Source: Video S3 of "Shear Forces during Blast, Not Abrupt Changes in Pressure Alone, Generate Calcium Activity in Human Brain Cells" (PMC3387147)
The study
The authors attach a pneumatic device to a well of a 96-well plate on a microscope and deliver a blast-like pressure pulse (about 0.1 ms rise, over within about 2 ms) to cultured human brain cells. They change the fluid volume in the well to vary the shear force at the cells, and film the cells' behaviour.

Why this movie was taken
It is the "without shear" condition, with 380 µl of fluid, so the gas-liquid surface is far from the cells. The pulse peaks at about 11 atm. The same field was also filmed with less fluid, in another movie. Cells are a dissociated primary culture of human fetal central nervous system, loaded with the calcium dye Fluo-4 (brighter when calcium rises). Single panel, shown in false colour; no colour key is given, but blue appears to be dim and green to red brighter. Wide-field, 20× air objective, 37 °C. Images were taken once per second, with the blast after about 100 s; the file seems to repeat frames, so exact timing per frame is unsure. No clock or scale bar.

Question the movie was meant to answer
What does calcium in these cells do before, during and after a pressure pulse given under the "without shear" condition?

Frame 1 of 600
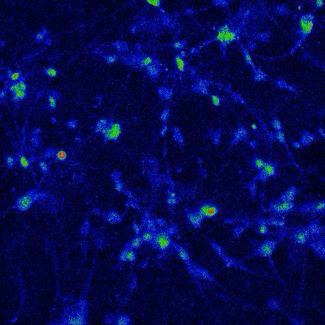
This is a mixed network of human fetal brain cells at rest, before the pressure pulse. Dissociated fetal CNS cultures usually contain neurons, astrocytes and immature progenitors; here the compact somata joined by thin, beaded processes look neuronal, while the broader, fainter, elongated cells are probably glia or progenitors, though no marker identifies them. Such cells hold cytosolic calcium near 100 nM by pumping it out across the plasma membrane and into the ER. Calcium rises when voltage-gated, glutamate-gated or mechanosensitive channels open, or when IP3 releases ER stores, and astrocytes can pass the rise to neighbours through gap junctions and ATP release. The experiment asks whether pressure alone, with little shear, can trigger any of these routes, or whether the membrane must be dragged or deformed.

Most cells now give low Fluo-4 signal, consistent with resting calcium, and a scattered minority of somata are brighter. Two small bodies are brightest: one is isolated and round, perhaps a dying cell or debris, and the other adjoins a dimmer cell. Because Fluo-4 is not ratiometric, brightness also reflects dye loading and cell thickness, so one frame cannot separate active cells from well-loaded ones; changes over the coming baseline will.

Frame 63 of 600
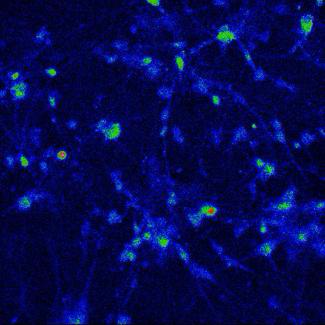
Most of the culture sits at a steady calcium baseline, but a few sites are already cycling by themselves. A swelling at the base of a process on the broad, faint, probably glial cell at the field's edge brightens twice, near frames 8 and 43, each time for about 7 s. The short neurite stretch right of the bright pair flickers faster and is clearest near frames 36 and 57. A small round body beside the rightmost somata dims at first, stays low for about half a minute, then climbs through the last 10 s or so.

These three sites rise at different times and do not recruit their neighbours, so each probably has its own source: channel opening in the neurite, or repeated ER release and refilling in the slower ones. No wave crosses the field.

The other bright somata stay bright and the brightest one varies by only about 5%, so their brightness probably reflects dye loading, thickness or chronically raised calcium. The isolated round body declines slightly and shows no transient, as a dying cell or dye-filled debris might.

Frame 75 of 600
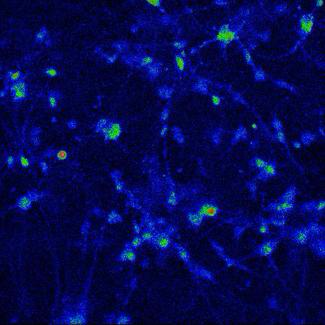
The small body beside the rightmost somata is at the top of a slow calcium cycle: its Fluo-4 signal peaks near frame 66 and stays high, while the somata next to it do not follow. A rise that takes about 15 s and then holds is slow for a single burst of spikes. Sustained entry or ER release is more likely, though the dye cannot separate them.

The other active sites are between events. The neurite right of the bright pair only flickers weakly, and the broad cell's process swelling stays at its floor. The rest of the network, including the brightest soma and its dimmer partner, holds its resting balance.

The processes and somata keep their shape, and nothing suggests that the pulse has arrived. The baseline is therefore quiet across the network but not silent: isolated events in these few sites are to be expected by chance, so only a rise shared by many cells could be credited to pressure.

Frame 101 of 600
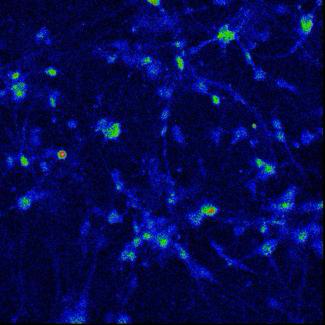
The pressure pulse reaches the culture at the end of this interval, and the cells do not visibly answer it at once. Frame 100 alone is blurred across the whole field and a blank margin appears, as expected if the pulse briefly jolts the focus; this falls at the planned 100 s if each frame is one second. By frame 101 the image is sharp again and no group of cells has brightened. Membrane tearing, or channels opening in many cells, would probably show within a second or two.

Before the pulse, local activity continues. The broad cell's process swelling fires near frame 87, a spot flanking a small soma in the leftmost group fires near 89, and the small body beside the rightmost somata returns to its floor. One compact soma in the leftmost group dims for about 10 s and is nearly recovered by frame 99.

The neurite right of the bright pair is slightly raised at frames 100 and 101, but it had begun to brighten in frame 99 and rises no higher than before. I read that as one more spontaneous event. Somata and processes remain intact.

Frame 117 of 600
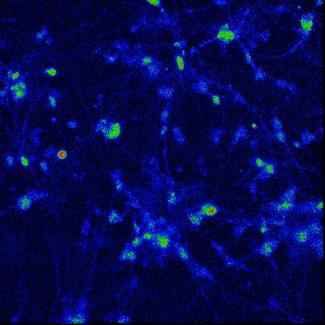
The network keeps its resting calcium balance through the first 17 s after the pulse. Nearly every cell region stays within 10% of its pre-pulse Fluo-4 signal, and neighbours do not brighten in sequence. The faster routes to a response, torn membrane or a shared opening of channels, are therefore not evident, and IP3 or ATP signals would have had time to begin.

This silence is informative because the same cells can respond: in the low-fluid recording of this field, a similar one-frame blur is followed within a second or two by rising somata and then a wave.

Local activity goes on as before. The neurite right of the bright pair has another small event near frame 112. The small body beside the rightmost somata starts a new rise at about frame 114, but it was already cycling before the pulse and its neighbours stay level, so this is probably its next cycle. The lower-cluster soma's variation is flicker. Somata and processes show no swelling, retraction or sudden dye loss.

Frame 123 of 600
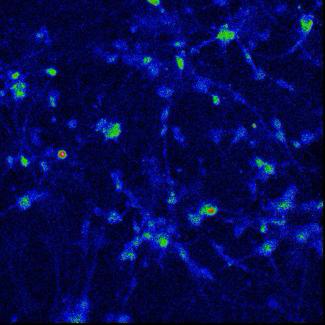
About 20 s after the pulse, most of the network still rests while three local sites rise within seconds of each other. The small body beside the rightmost somata is climbing through its slow cycle. The broad cell's process swelling begins a rapid transient at about frame 120, and the neurite right of the bright pair is a little brighter at the end.

Their overlap could suggest a delayed effect of the pulse, but it is more simply chance. All three were active before it, none rises beyond its earlier range by more than the noise, and the cells beside them do not follow. The broad cell's new event also comes about 38 s after its last, close to its pre-pulse spacing, so the pulse did not visibly reset or hasten it.

There is no shared rise. The lower-cluster soma is back down, the brightest soma and its partner stay within range, and somata and processes show no swelling or dye loss.

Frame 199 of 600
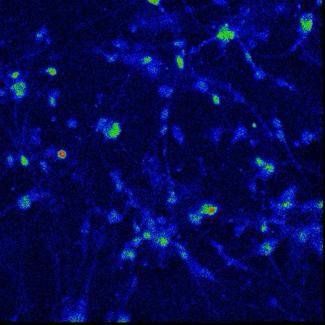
The network keeps its resting calcium balance from about 23 to 99 s after the pulse, so no delayed shared response appears on the time scale of glial IP3 and ATP waves. In human CNS cultures exposed to blast with shear, such waves last for minutes and are carried mainly by astrocytes (PMC4861979).

The local sites continue on their own schedules. The broad cell's process swelling fires near frames 125 and 180. The small body beside the rightmost somata peaks near 130, sags and partly refills near 160, then returns to its floor by 199. The neurite right of the bright pair flashes repeatedly, most clearly near 141, 149 and 164. A site that keeps returning while its neighbours stay level points to local calcium entry or ER release, cleared by pumping each time; simple noise would not stay at one place.

None of these sites is recruited in sequence. One soma left of the lower cluster brightens slowly to about frame 140 and eases back, but its climb began before the pulse. Somata and processes remain attached, without swelling or dye loss.

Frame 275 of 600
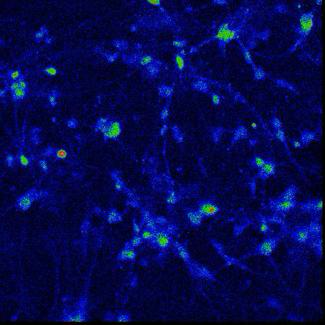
The culture passes from about 100 to 175 s after the pulse with most somata still at resting calcium and no wave. Any delayed response passed through glia should have shown itself by now, so pressure with little shear has not started one in this field.

The active sites continue separately. The neurite right of the bright pair gives its strongest flash so far near frame 220, lighting a compact bar for several seconds before it clears. The broad cell's process swelling fires near 217 and 257, and the small body beside the rightmost somata completes one cycle near 231 and is high again at the end. The first neurite flash and broad-cell event nearly coincide, but their other events do not, so a shared trigger is unlikely.

The stronger neurite flash could mean that its channels or stores recover for longer between events, which is a guess. Its neighbouring somata stay out of it. The soma near the right edge holds nearly level, and the brightest soma's changes stay small. Somata and processes remain attached, without swelling or dye loss.

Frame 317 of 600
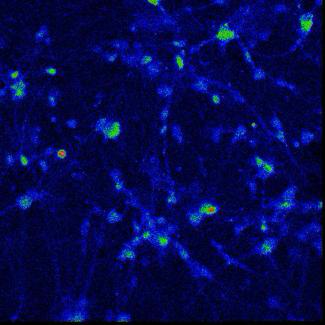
One soma near the right edge drops to a lower calcium level while local activity elsewhere continues. Its bright centre fades from about frame 303 and is nearly gone within some 12 s, whereas nearby somata hold steady. A focus change would probably affect those too, so this looks more like calcium being pumped out after entry or release has slowed. It begins about 200 s after the pulse and in one cell only, which gives no reason to tie it to pressure.

The neurite right of the bright pair flashes near frame 302 and is at its floor by about 315. The broad cell's process swelling fires near 304. The small body beside the rightmost somata stays high for about 20 s, falls to its floor, then starts up again. The neurite flash falls just before the soma's fade, but a single overlap does not show that one caused the other.

There is still no shared rise or wave. Somata and processes remain intact.

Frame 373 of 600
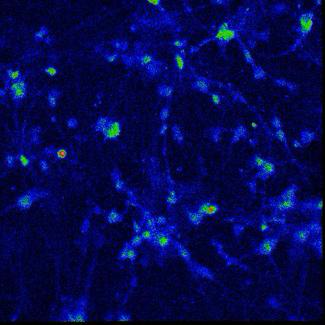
The soma near the right edge regains its calcium level: it stays dim until about frame 346, then climbs steadily over roughly 25 s to where it was before its fall. A full recovery argues against dye leaking from a damaged cell and fits calcium entry or ER release switching off for about 40 s and then returning.

The faster sites go on. The neurite right of the bright pair flashes four times, near frames 321, 335, 350 and 370, with 335 the strongest, and its adjoining somata do not follow. The small body beside the rightmost somata peaks near 325 and again near 359 with a trough between. The broad cell's process swelling fires once, near 353. The neurite fires repeatedly while the right-edge soma stays dark, so the two are not tightly coupled.

Most of the culture stays at baseline. With no shared rise and no visible damage more than four minutes after the pulse, these local rhythms look like the culture's own activity, as they did before it.

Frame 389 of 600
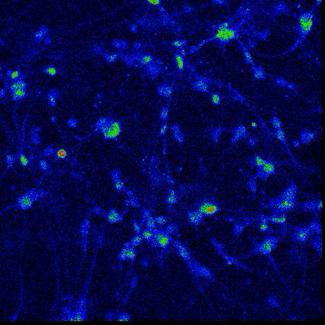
The same short neurite stretch right of the bright pair fires again, while most of the culture holds its resting calcium. It sinks to a trough near frame 377, has a weak event near 381, then rises within about 3 s to a compact bar at 389.

A rise this abrupt suggests channels opening or a quick local release from the ER, with pumps clearing calcium between events. Its return to one site points to a local cluster of channels or release sites, or to a synaptic contact. If the process is glial rather than neuronal, it could be a spontaneous microdomain event of the kind known in astrocyte processes.

The small body beside the rightmost somata moves the other way, falling from its high phase to near its floor, so the two sites are not driven together. The small body just below the neurite and the neighbouring somata do not follow. There is still no shared rise, dye loss or visible damage, and this recurrence adds no evidence for a response to pressure.

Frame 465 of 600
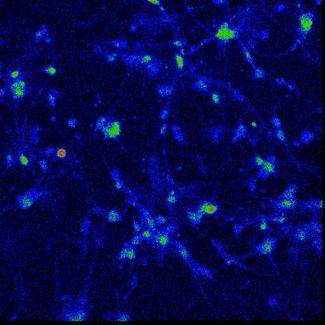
The neurite stretch right of the bright pair clears its calcium within a few seconds of its flash at frame 389, then fires strongly twice more, near 442 and 462. The second is its strongest event so far and lights a full compact bar for about 6 s, with a fainter length of process leading into it, before falling again. Bigger events after longer gaps would fit channels or stores that need time to recover, though that is a guess.

The small body beside the rightmost somata behaves more slowly: it falls to its floor near frame 411, rises to a peak near 425, stays high for about 15 s and is back near its floor by 465. The broad cell's process swelling pauses for about 80 s and then fires near 434. One soma above the bright pair steps up over about 10 s from frame 427 and stays up, a lasting change in a single cell that could be calcium or a small focal shift.

More than six minutes after the pulse, the network still shows no collective rise, overload or dye loss. Neighbouring somata do not join any of these events.

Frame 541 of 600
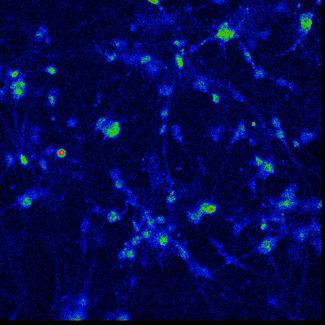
The culture remains near resting calcium, and its few active sites keep their own pace. The neurite right of the bright pair has a clear flash near frame 496, then weaker ones near 510, 524 and 539. The small body beside the rightmost somata goes through another cycle, peaking near 480, reaching its floor near 515 and rising again by the end. The broad cell's process swelling fires near 500.

The neurite also flashes while the small body is low, and the small body peaks while the neurite is quiet, which favours independent sources. The small body brightens at the same place in every cycle, so an object drifting through focus is an unlikely cause.

A patch on the edge of the nearest soma pair above brightened over about 25 s to a peak near frame 484 and fades slowly through the rest of the interval. That could be a slow calcium rise in one cell or process. The soma near the right edge dims slightly near 507 and partly recovers.

No shared rise, delayed wave, sustained overload or dye loss appears, so most cells have kept their membranes and calcium pumping working.

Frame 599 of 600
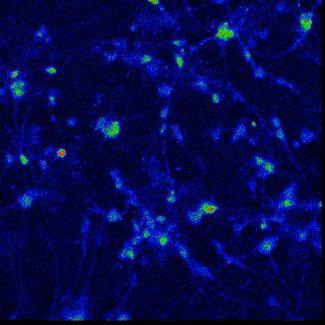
The same neurite stretch right of the bright pair fires again after about 20 s of quiet. A brief flicker near frame 581 is followed by its strongest event of the movie: from about 587 it builds over 5 s to a compact bar, holds for about 7 s and is near baseline by the last frame. The long plateau suggests calcium entry or ER release that repeats or is sustained, followed by pumping.

The small body beside the rightmost somata starts its own rise near frame 583, a few seconds before the neurite's main event, and fades as well. Each has fired alone, so shared input or coincidence are both possible. The broad cell's process swelling fires near 543 and not again. The brightest soma and the soma near the right edge change little, and neighbouring somata do not join the neurite.

The movie ends about 500 s after the pulse with no collective rise, delayed wave, lasting overload or visible dye loss. About 11 atm with little shear did not evoke a detectable network calcium response, which fits deformation, more than pressure itself, being the effective stimulus. Subtler injury would not show here.

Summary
Resting brain cells keep cytosolic calcium low by balancing leak and channel entry against extrusion and ER uptake. Membrane tearing, channel opening or IP3-driven ER release would raise Fluo-4 signal, and gap junctions or ATP could spread the rise. This mixed culture, probably neurons with glia or progenitors, kept that balance before and after the pulse. Most somata stayed near a steady level from frame 1 to 599, with no shared rise or travelling wave.

A few sites cycled on their own from the start. A process swelling on a broad, probably glial cell gave twelve transients of about 7 s, mostly 35–55 s apart. A small body beside the rightmost somata rose and fell slowly about every 50 s. A short neurite stretch right of the bright pair flashed five to eight times per 100 frames, with its largest events near frames 220, 462 and 593. One soma near the right edge dimmed at about frame 303 and recovered by about 372. Somata and processes stayed attached, without visible swelling or dye loss. Each frame is a separate image, about one second apart.

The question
The movie answers it clearly for this field. The pulse falls at frame 100, the single most blurred image, where a blank margin also appears. Before it, the network is quiet apart from the local cycling. In the first 30 s after it, the typical cell region changed by about 1% or less, and only one or two in a hundred rose by more than 10%. No delayed wave or overload followed during the next 500 s. The cycling was not visibly started, stopped or reset: the broad cell fired near frames 87 and 125, a gap like its earlier ones. Calcium during the 2 ms pulse itself is too brief to resolve at this rate.

The low-fluid recording of the same field gives the contrast. There the same blur at frame 100 is followed by rising cells within a second or two, a wave that takes about 25 s to cross the field, and a rise of more than 10% in nearly nine of ten cell regions. The silence here is therefore not a failure of the dye or the cells. With pressure matched and fluid volume changed, shear is the likely difference, as the same group later summarised (PMC4861979). One field per condition and an unstated order of the two pulses limit that conclusion.

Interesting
First, the neurite stretch flashes repeatedly without neighbouring somata. It may hold clustered channels, ER release sites or a synaptic contact, or be a glial microdomain. I am sure the events recur, but unsure of the mechanism. Faster imaging with TTX, glutamate-receptor blockers or ER store depletion, then MAP2 and GFAP staining, would separate these.

Second, the small body and the broad cell's swelling are slow oscillators that run at their own pace, before and after the pulse. Their timing suggests ER release and refilling: slow spontaneous oscillations that resist TTX and depend on metabotropic glutamate receptors occur in both neurons and astrocytes of the striatum (PMC3893197). Whether that holds here is a guess. IP3-receptor block or store depletion should stop them if it does, and TTX should not.

Third, cultured astrocytes respond to steady shear below about 0.1 dyn/cm² for seconds, through Piezo1 sensitised by a lipid carried on albumin (PMC11167526). A brief pulse with enough shear might use the same channel; this movie cannot tell. Repeating the low-fluid pulse with GsMTx4, or graded fluid volumes at fixed pressure, would test it and find the shear threshold.

